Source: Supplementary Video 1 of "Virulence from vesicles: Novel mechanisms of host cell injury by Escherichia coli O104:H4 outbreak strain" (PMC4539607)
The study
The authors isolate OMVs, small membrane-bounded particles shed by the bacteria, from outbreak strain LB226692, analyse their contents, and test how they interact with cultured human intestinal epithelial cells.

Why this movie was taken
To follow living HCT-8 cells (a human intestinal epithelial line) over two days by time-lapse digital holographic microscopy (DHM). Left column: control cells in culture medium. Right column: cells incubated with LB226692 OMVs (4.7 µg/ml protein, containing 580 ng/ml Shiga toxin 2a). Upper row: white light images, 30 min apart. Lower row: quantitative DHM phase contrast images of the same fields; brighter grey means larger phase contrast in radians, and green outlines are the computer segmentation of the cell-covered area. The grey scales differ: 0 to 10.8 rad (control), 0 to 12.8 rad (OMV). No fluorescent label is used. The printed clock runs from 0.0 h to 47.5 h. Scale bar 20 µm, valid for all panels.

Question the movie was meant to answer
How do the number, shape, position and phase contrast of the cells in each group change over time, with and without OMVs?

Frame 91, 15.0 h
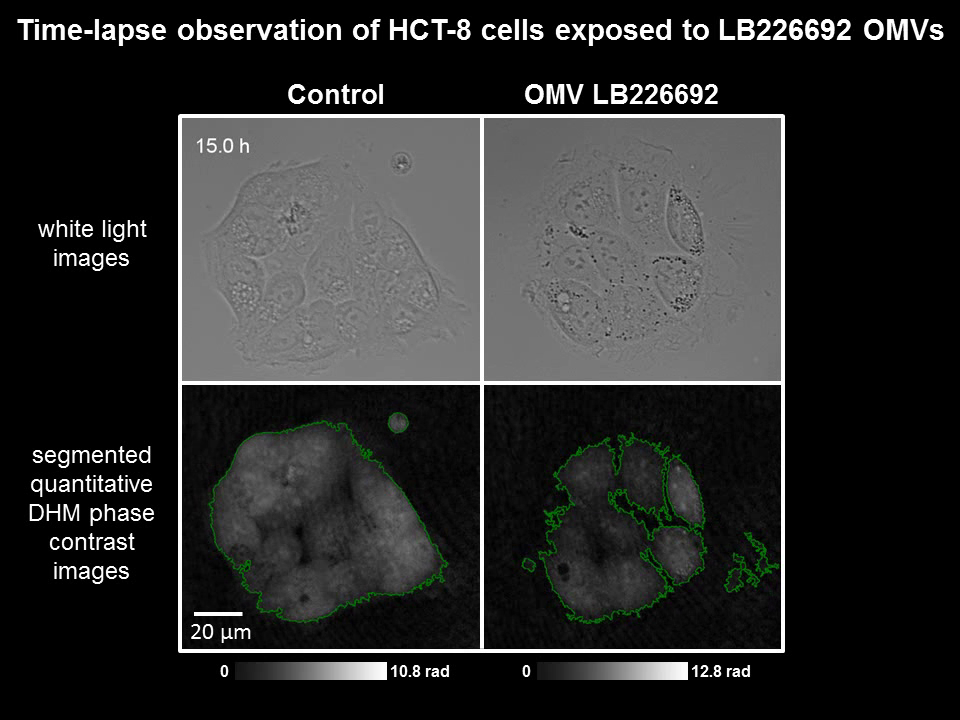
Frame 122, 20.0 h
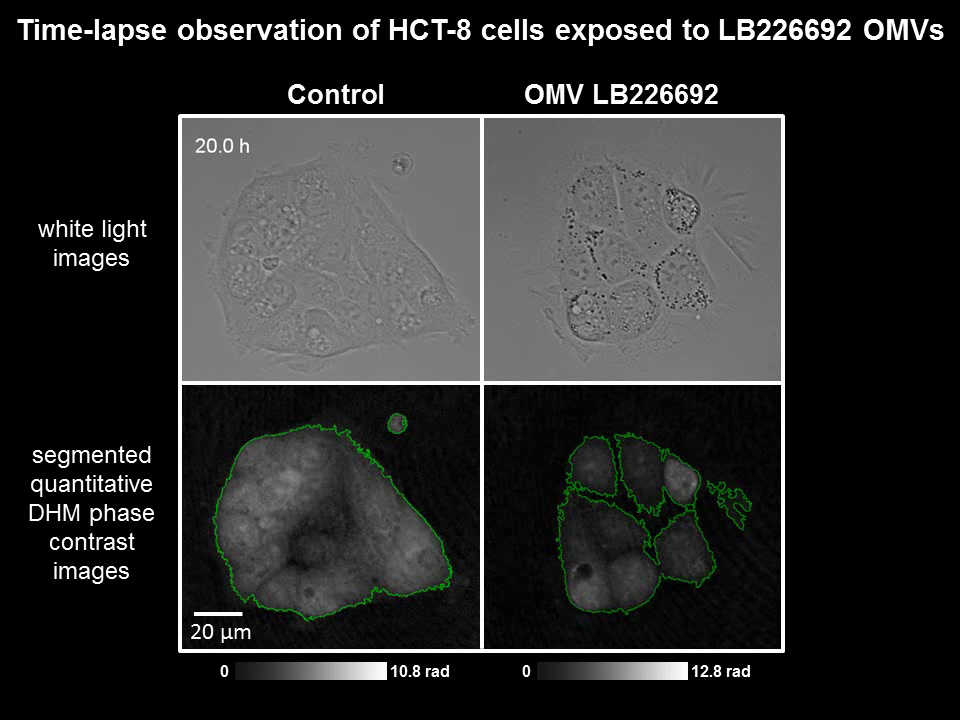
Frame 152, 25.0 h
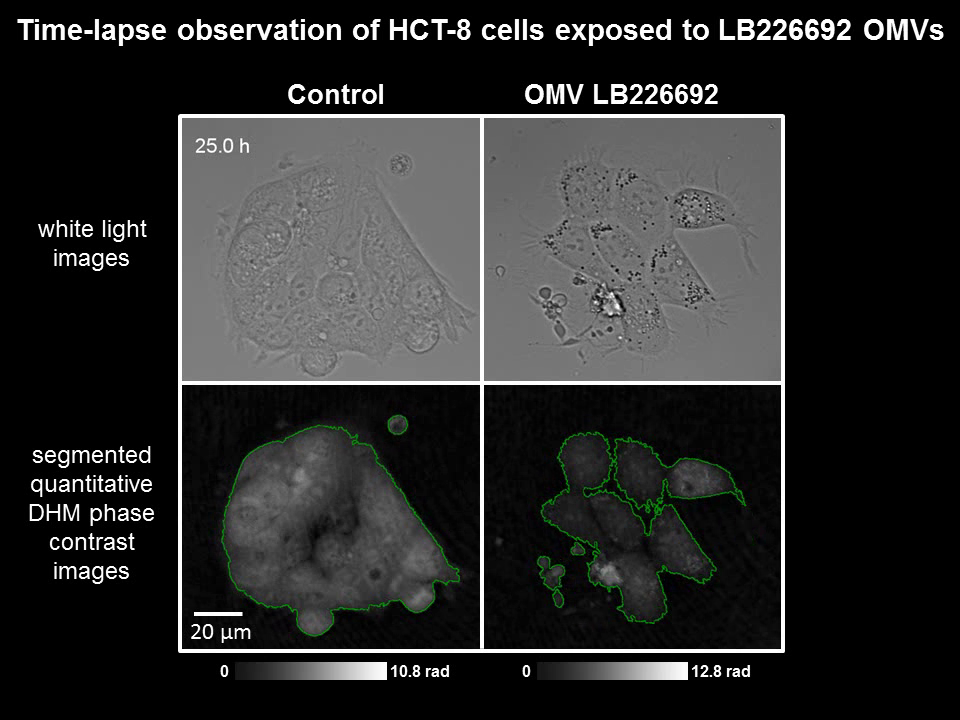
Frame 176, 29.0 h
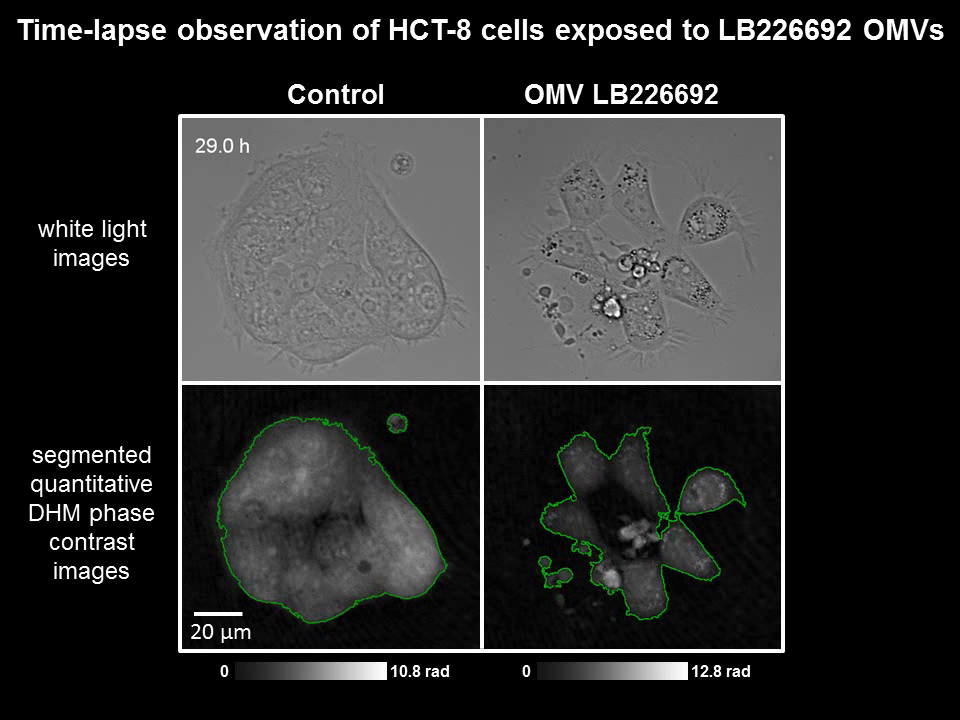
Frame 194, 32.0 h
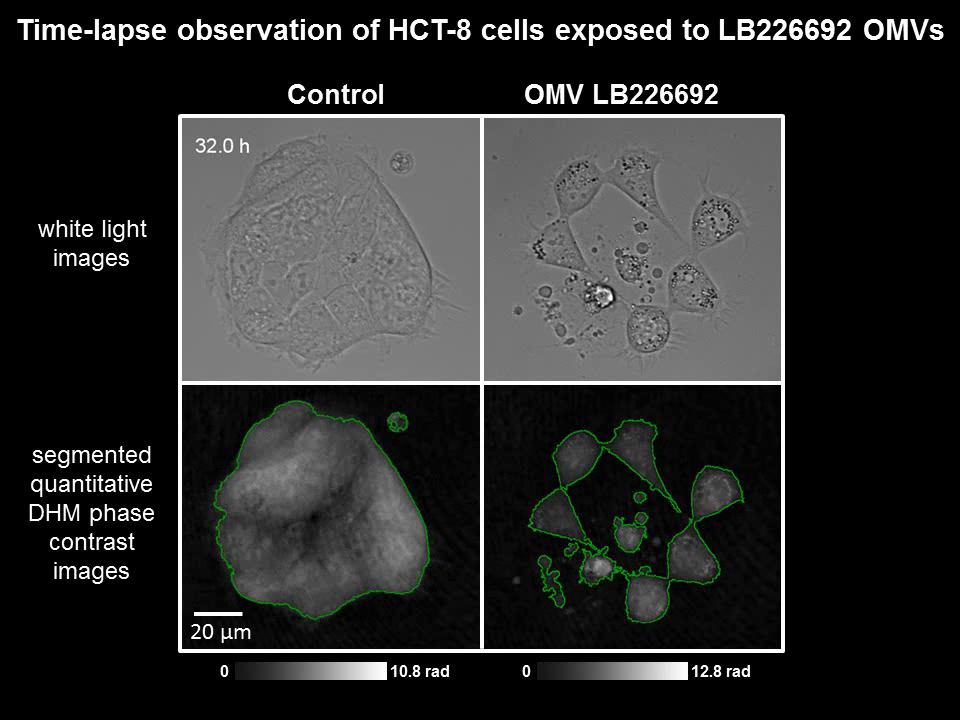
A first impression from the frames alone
Hours-long contraction is reversible and poorly predicts death. Seen: one cell contracts by 15 h, flattens by 17.5 h and appears to die only at 45.0 h. Another rounds by 30.5 h, regains attached corners by 36 h, then dies by 38.5 h. The former spindle cell contracts, re-extends at 22–25 h, rounds again and is still attached at 47.0 h. Inference: a reversible adhesion or contractility failure may precede a separate irreversible death step. Alternatives are partial recovery from early apoptotic signalling, or a cell entering and slipping out of mitosis without dividing. No marker separates these.

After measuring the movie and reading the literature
Some vesicle-treated cells round up, then re-flatten
In one field of eight gut cells exposed to toxin-carrying bacterial vesicles, one cell clearly and another mildly rounded up for hours and then flattened again without dividing, and one of these two later died.

What cannot be tested comes first: the movie has no caspase, chromatin, adhesion or force signal, no second field, and no vesicles lacking the toxin. So cause, mechanism and toxin dependence are open. What follows is about eight cells in one field.

Two of the eight show a contraction that reverses, and one is clear. The former spindle cell draws in from about 205 to 130 µm² by 20.5-23 h, round and refractile, then returns to about 200 µm² around 24 h. Its core phase falls in step in a fixed disc that needs no segmentation. It is alive at 47.0 h. Its outer neighbour thickens by 13.5-15.5 h and thins again by 17 h, keeping visible nucleoli, and dies at 45.0 h. That case is milder: its segmented area did not shrink, its summed phase was not constant, and the 15.0 h frame has a field-wide phase jump.

The third claimed case fails. The cell beside the first corpse shrinks at 30-31.5 h and stays small until it dies; the corner at 36 h is where a tether had pulled. It probably reversed earlier, round at 19-23 h and elongated by 25 h, but the corpse confuses the measurement. The spindle cell's second rounding is only a compact shape. The closing 47.5 h frames repeat the 24 h frames.

Hours ahead, thickness, small area and roundness did not consistently rank which cell would die next (phase: 12 of 25 pairs at 20 h, 5 of 12 at 30.5 h). Against that, phase ranked 5 of 7 pairs correctly at 37 h, and two cells drew in during the last hour before death. So 'poorly predicts death' holds only for long contraction, and with very low power.

The preferred reading is contraction onto retained adhesions, then respreading along old retraction fibres, with quick apoptosis later. I checked whether a neighbour's death triggers respreading: only one of twelve survivor-death pairs clearly fits, so I drop it. Adhesion failure fits poorly because fibres persist. Mitotic slippage is unlikely, since control edge cells round and separate in about an hour. A reversed apoptotic signal, or plain edge-cell motility, is not excluded.

The source paper reports five of eight deaths and cells leaving the aggregate, but the passages read do not mention reversal, and its figure shows only 0, 24 and 48 h. The nearest paper opened, holography of ricin-treated cells, reports rounding and treats round, thick cells as presumed dead. Left as new is a small caution: one clear and one mild example of such a cell flattening again.

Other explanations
1) Partial, reversed early apoptotic signalling, 0.15. For: bulk caspase-9/-3 activation at this OMV dose at 48 h (Fig 6e). Against: no blebbing or fragmentation during the episodes of S or N, and no washout is described, unlike the anastasis cases in PMC6170572. Not excluded.
2) Mitotic entry with slippage, 0.05. For: S is round and refractile for about 4 h and its chromatin cannot be read. Against: slow shrinkage starting as a spindle; N keeps nucleoli; control edge cells round and separate within about 1 h; the authors report no divisions with OMVs.
3) Ordinary edge-cell motility unrelated to toxin, 0.15. For: S later moves outward and the paper says single cells left the aggregate. Against: no such cycle seen in the control, but that patch is compact and has no isolated edge cell, and its cells were not segmented, so this is weak.
4) Segmentation, focus or phase-scale artefact, 0.05 for S, higher for N. Against for S: white light, area and segmentation-free core phase agree. For N: a field-wide jump at 15.0 h and no shrinkage in area. The C recovery at 36 h is a misread tether.

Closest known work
NEAREST, opened: PMC6468687, DHM of ricin/abrin-treated HeLa and Vero cells. Same readout and toxin class, and it cites DHM of Shiga toxin with rounding and greater thickness. It averages cells and excludes round, thick ones as presumed dead; no single-cell reversal in the passages read. What is left as new: 1 clear and 1 mild example of such a cell flattening again.
PMC5802730 (opened): recovery of protein synthesis after removal of low-dose Shiga toxin 1; cells with very low synthesis often not apoptotic. Differs in washout, dose and lack of shape histories.
PMC6170572 (opened): anastasis review; shrinkage and blebbing reversed after stimulus removal. Here no blebbing and no washout described.
PMC4539607 (source, opened): deaths and cells leaving the patch, not reversal.
PMC5310930 (opened by keyword): O157 OMVs; no holographic time-lapse found.
PMC7614879 and PMC6303304 (search listings only): mitotic rounding/respreading with retraction fibres; variable apoptosis timing.

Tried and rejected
Closing 47.5 h frames as recovery: duplicated 24 h frames. C's recovery at 36 h: area and circularity flat, corner explained by a tether. S's second rounding as an equal event: area stays near 190 µm². Neighbour death as trigger of respreading: 1 clear case in 12 survivor-death pairs. Mass conservation: holds only as 'no loss' for S, fails for N. Contraction as predictor: near chance hours ahead, but 5/7 and 2/3 at 37 and 40 h, and M and L drew in just before death. Watershed values of S after 45 h and of C at 15.0 and 22.0 h are merges with neighbours and were not used. Ten literature searches found no report of this exact behaviour, limited to titles and abstracts in PubMed Central.

